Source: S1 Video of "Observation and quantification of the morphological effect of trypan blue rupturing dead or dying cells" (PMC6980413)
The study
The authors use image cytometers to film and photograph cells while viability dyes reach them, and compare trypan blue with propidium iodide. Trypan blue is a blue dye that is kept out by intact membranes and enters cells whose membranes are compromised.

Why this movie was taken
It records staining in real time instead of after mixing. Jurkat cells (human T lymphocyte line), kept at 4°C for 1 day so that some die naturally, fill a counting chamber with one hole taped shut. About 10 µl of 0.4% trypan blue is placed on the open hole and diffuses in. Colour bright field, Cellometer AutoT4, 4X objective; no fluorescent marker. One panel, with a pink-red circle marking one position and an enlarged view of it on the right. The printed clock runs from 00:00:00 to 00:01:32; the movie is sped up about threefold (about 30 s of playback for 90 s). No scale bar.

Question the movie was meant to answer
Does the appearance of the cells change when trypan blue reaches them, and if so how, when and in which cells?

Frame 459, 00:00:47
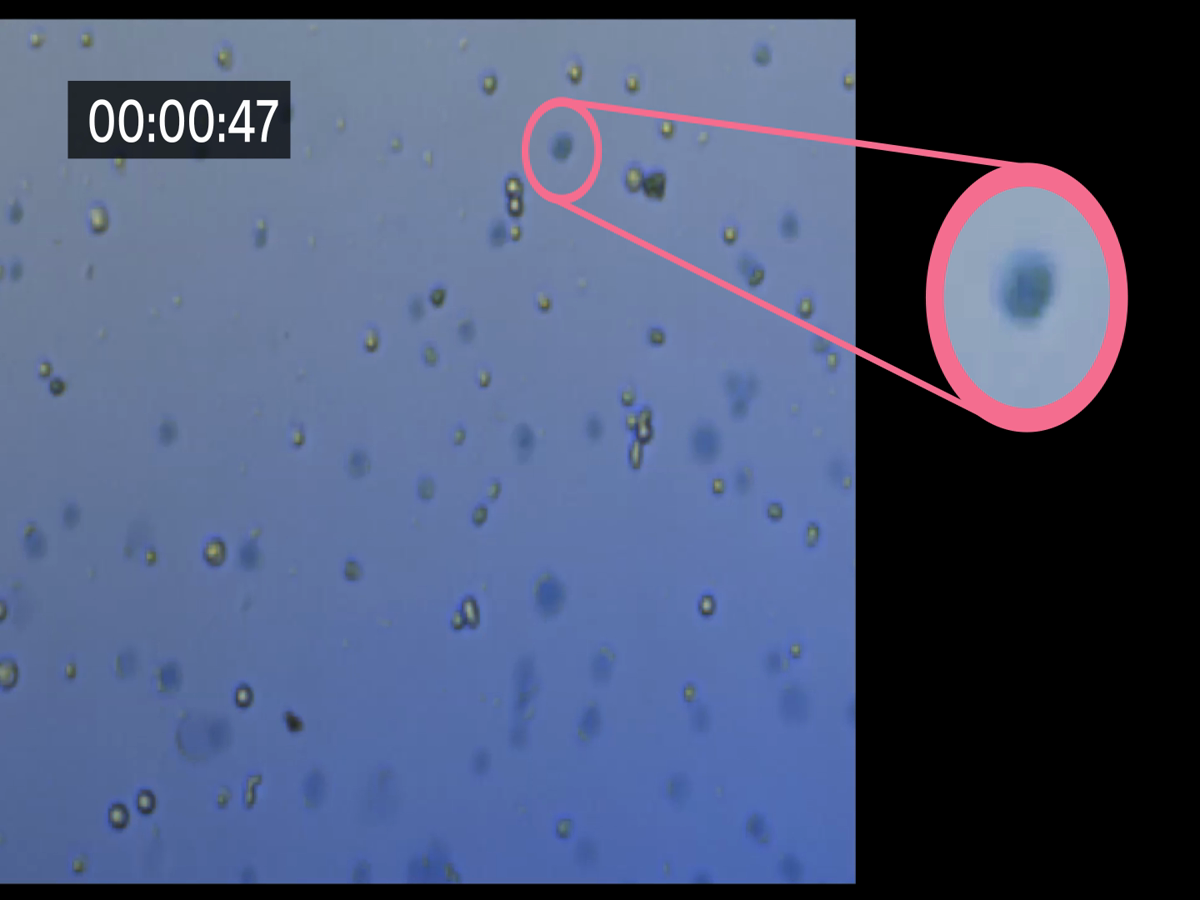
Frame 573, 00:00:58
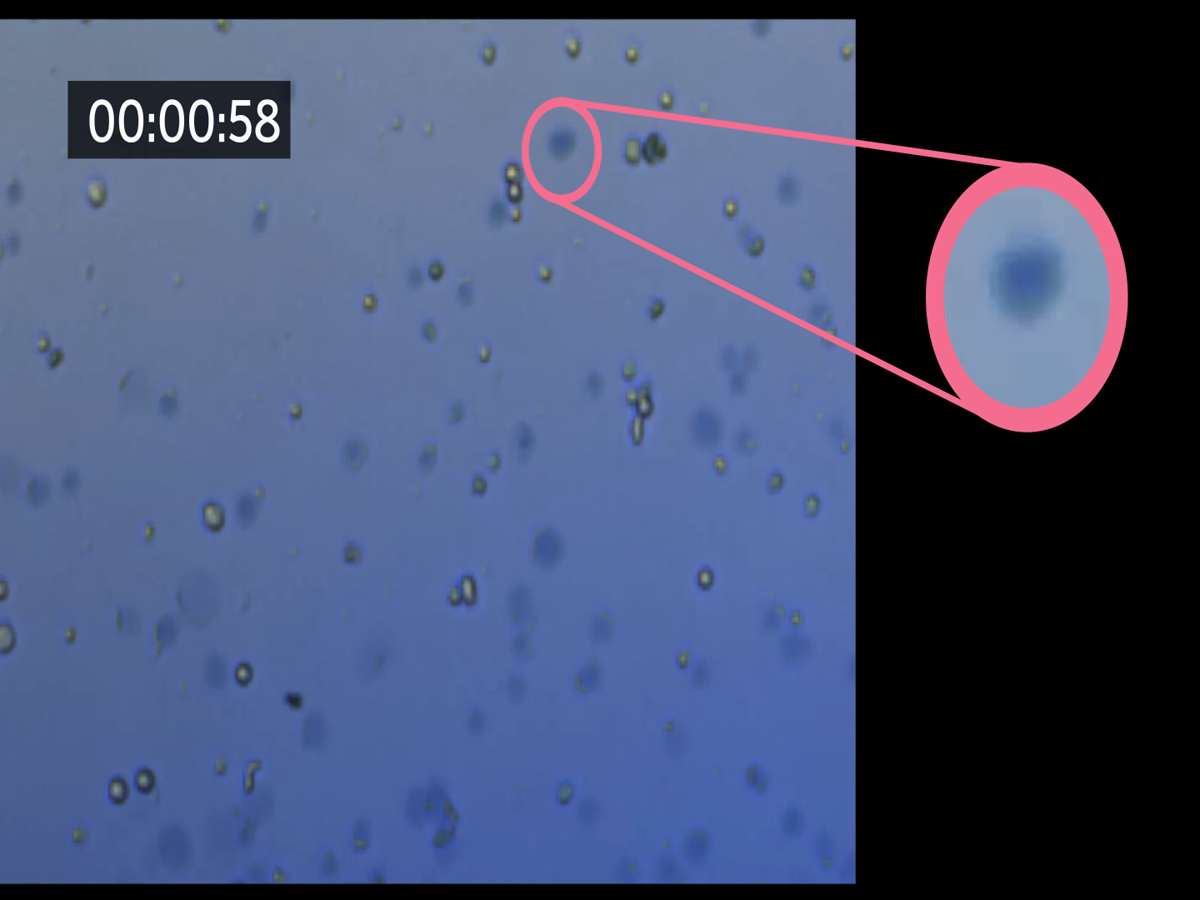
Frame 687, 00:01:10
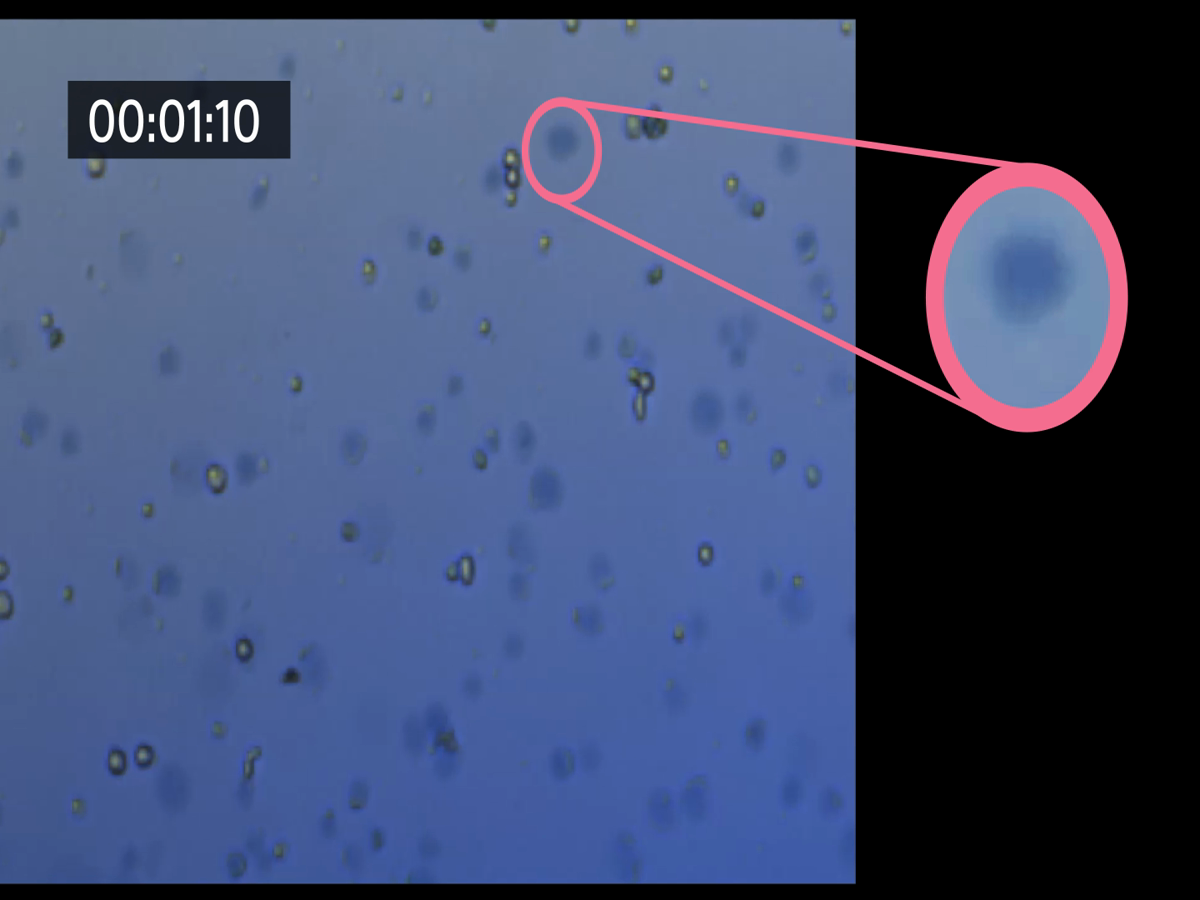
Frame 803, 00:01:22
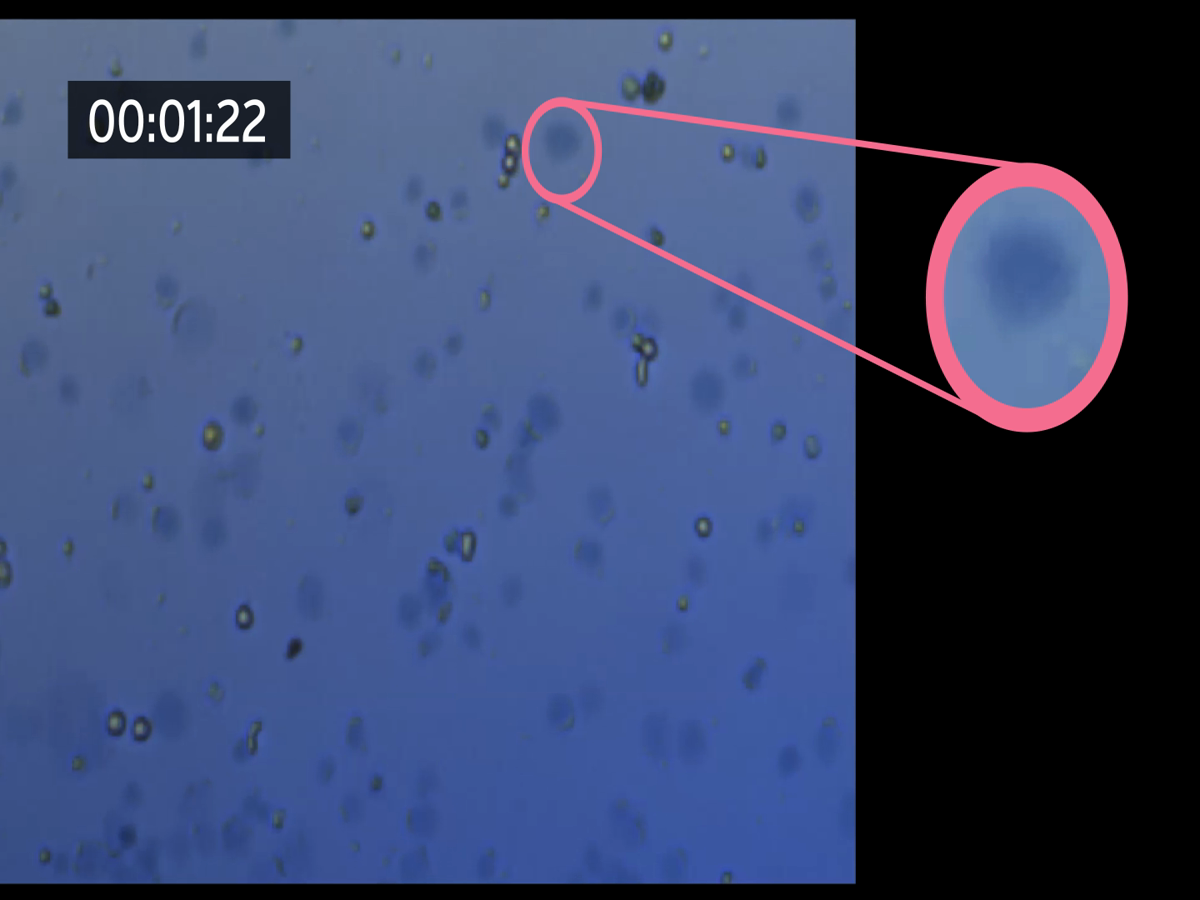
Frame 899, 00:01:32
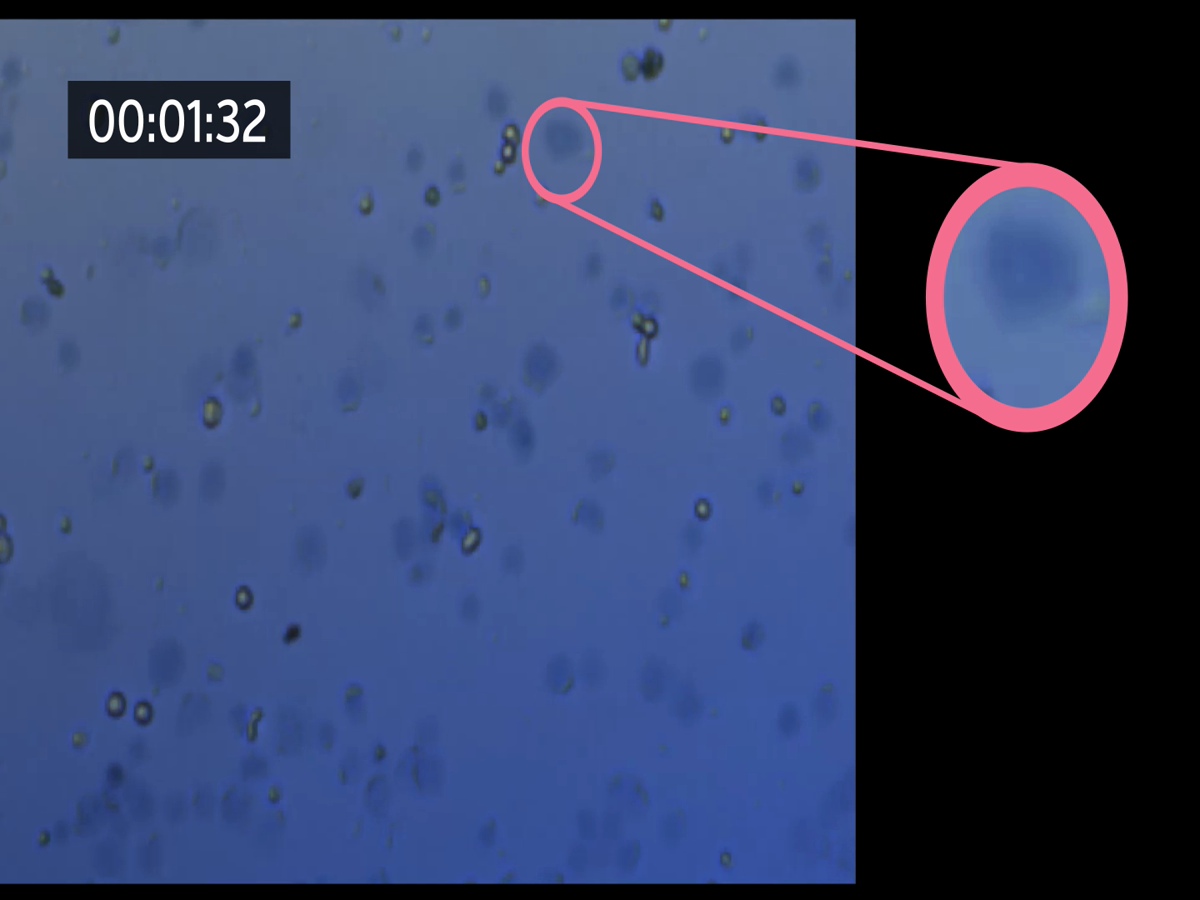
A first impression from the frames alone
A cell turns into a pale, enlarged oval in strong dye well before a stained mass appears beside it. Seen: this cell is compact and bright early, looks elongated and paler from roughly 60-70 s, and persists as a pale oval without dense staining. At about 87-91 s a dye-dense mass appears at one side. This order differs from the circled cell, which darkened before it spread. Inference: it may have swelled or blebbed while still excluding dye, and its membrane then failed during the recording, making it a candidate for rupture caught live. A slow leak, or a stained body drifting past at another depth, remains possible.

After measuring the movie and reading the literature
Late-staining cell pales first, then dyes one-sidedly
One Jurkat cell slowly lost its bright centre and grew slightly over about a minute in trypan blue, then took up dye on one side within about ten seconds, a late case of the swelling and rupture this paper already films.

Jurkat cells stored cold for a day were filmed as trypan blue reached them. The question is whether one cell at the right margin swelled and paled while keeping dye out, then ruptured on camera. The test that would decide the first half, a cytosolic dye beside trypan blue, cannot be run on this film, and dye exclusion is not shown.

The cell is easy to follow. It becomes a paler, larger oval, but not suddenly at 60-70 s: its peak red transmission drops, unevenly, from 0.38 to 0.16 by 64-72 s and to zero by 86-88 s. A small neighbour and a large bright cell in the same dye keep theirs, so rising dye or global focus is not the cause. Area grows by about 25-30%, modest against threshold error: the large control's area also wandered.

Red absorbance creeps up until 81 s, then rises about twenty times faster. The stain begins as a cap inside the cell's outline and spreads to one side, leaving a refractile remnant at the other. A blurred stained body approaches from below but stays separate until the mass has formed. Drift-in is thus very unlikely, and live failure of the dye barrier is the natural inference.

The slow red rise and falling transmission during the pale phase are what a slow leak would give, though lost refractility could also give them. One measurement cuts against a purely private event: the middle neighbour fades slowly and darkens a little at 85-90 s too, without a one-sided mass.

The sequence is not unusual. Of four hand-tracked staining cells, three fade before staining strongly and two form a clear one-sided mass with a remnant, but only this one enlarges by 25% first. At 10X, S2 shows a pale cell becoming a blue mass beside a bright crescent in about a second, and S3 shows cells tinting over minutes before turning blue with a remnant at the edge; S5 looks alike at low scale. Heat-killed cells darken in place and PI-exposed cells show no such change. The target is mainly a late, slow example in stronger dye.

The paper describes this rupture, the bright remnants, and delays from immediate to over five minutes; S3 Fig shows one-sided masses. It does not, in what I read, time refractility loss against dye entry. Swelling as a trigger of permeabilization is known in regulated necrosis (PMC10657445). What remains is a single-cell timing detail.

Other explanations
1. True swelling with full dye exclusion, then abrupt rupture (the reader's inference), about 20% for the exclusion part. For: strong slope change at 81 s; red absorbance almost flat to 60 s (0.0005/s). Against: relative red transmission of the centre falls through the pale phase while A and D hold theirs; E2 fades without enlarging.
2. Slow leak throughout, then rupture, about 50%. For: slow red rise with falling blue contrast; cells in S3 tint green for minutes before turning blue. Against: the early slope is small (B's 15-80 s slope is 0.0004/s and D's 0.0002/s), and lost refraction also changes colour.
3. Stained body drifting in at another depth, about 3%. Stain begins as a cap within the outline; the visible neighbour stays separate.
4. Focus or depth change causing the paling, about 15% as a contributor. For: rim contrast falls with the centre; B darkens mildly at 85-90 s. Against: A and D stay sharp; defocus does not explain a one-sided dye mass.
5. Compression or threshold artefact, about 5% for the whole event, but it may exaggerate the size gain.

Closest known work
Nearest: PMC6980413 (opened, the source): same cells, dye and rupture morphology with varying delay. Left over: single-cell timing of refractility loss versus uptake, from one cell.
PMC10657445 (opened at passages): cell swelling (oncosis) and hypotonic shock activate NINJ1 and drive plasma membrane permeabilization in regulated necrosis. Same order, swelling then permeability; differs in cells, dye (Sytox Green) and induced death over hours.
PMC8769294 (opened at one passage): absorbance microscopy of trypan blue content per cell; a search in it for 'rupture', 'diffuse', 'kinetic' and 'over time' returned one general passage.
PMC3167804 (abstract opening only): trypan blue enters viable cells through toxin pores, so uptake need not mean lysis.
PMC6294780 (abstract opening only): subcellular events preceding plasma membrane rupture in pyroptosis.

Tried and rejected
Automated linking of all cells for a population distribution of fading and staining times: rejected, because most 'lost' events proved on inspection to be tracking or threshold errors (cells still bright); no population number is claimed. Half-maximum areas leaked into a neighbour at 76-87 s. The circled cell's trace in a check was mis-centred and is not used, so the reader's contrast with the circled cell is checked by eye only. Left-margin candidates do not fit the described three-cell row as well. Size at 90-92 s is contaminated. Measurements against the reading: B's parallel late darkening, D's area wander, the non-monotonic early fade of C, E2's constant area.

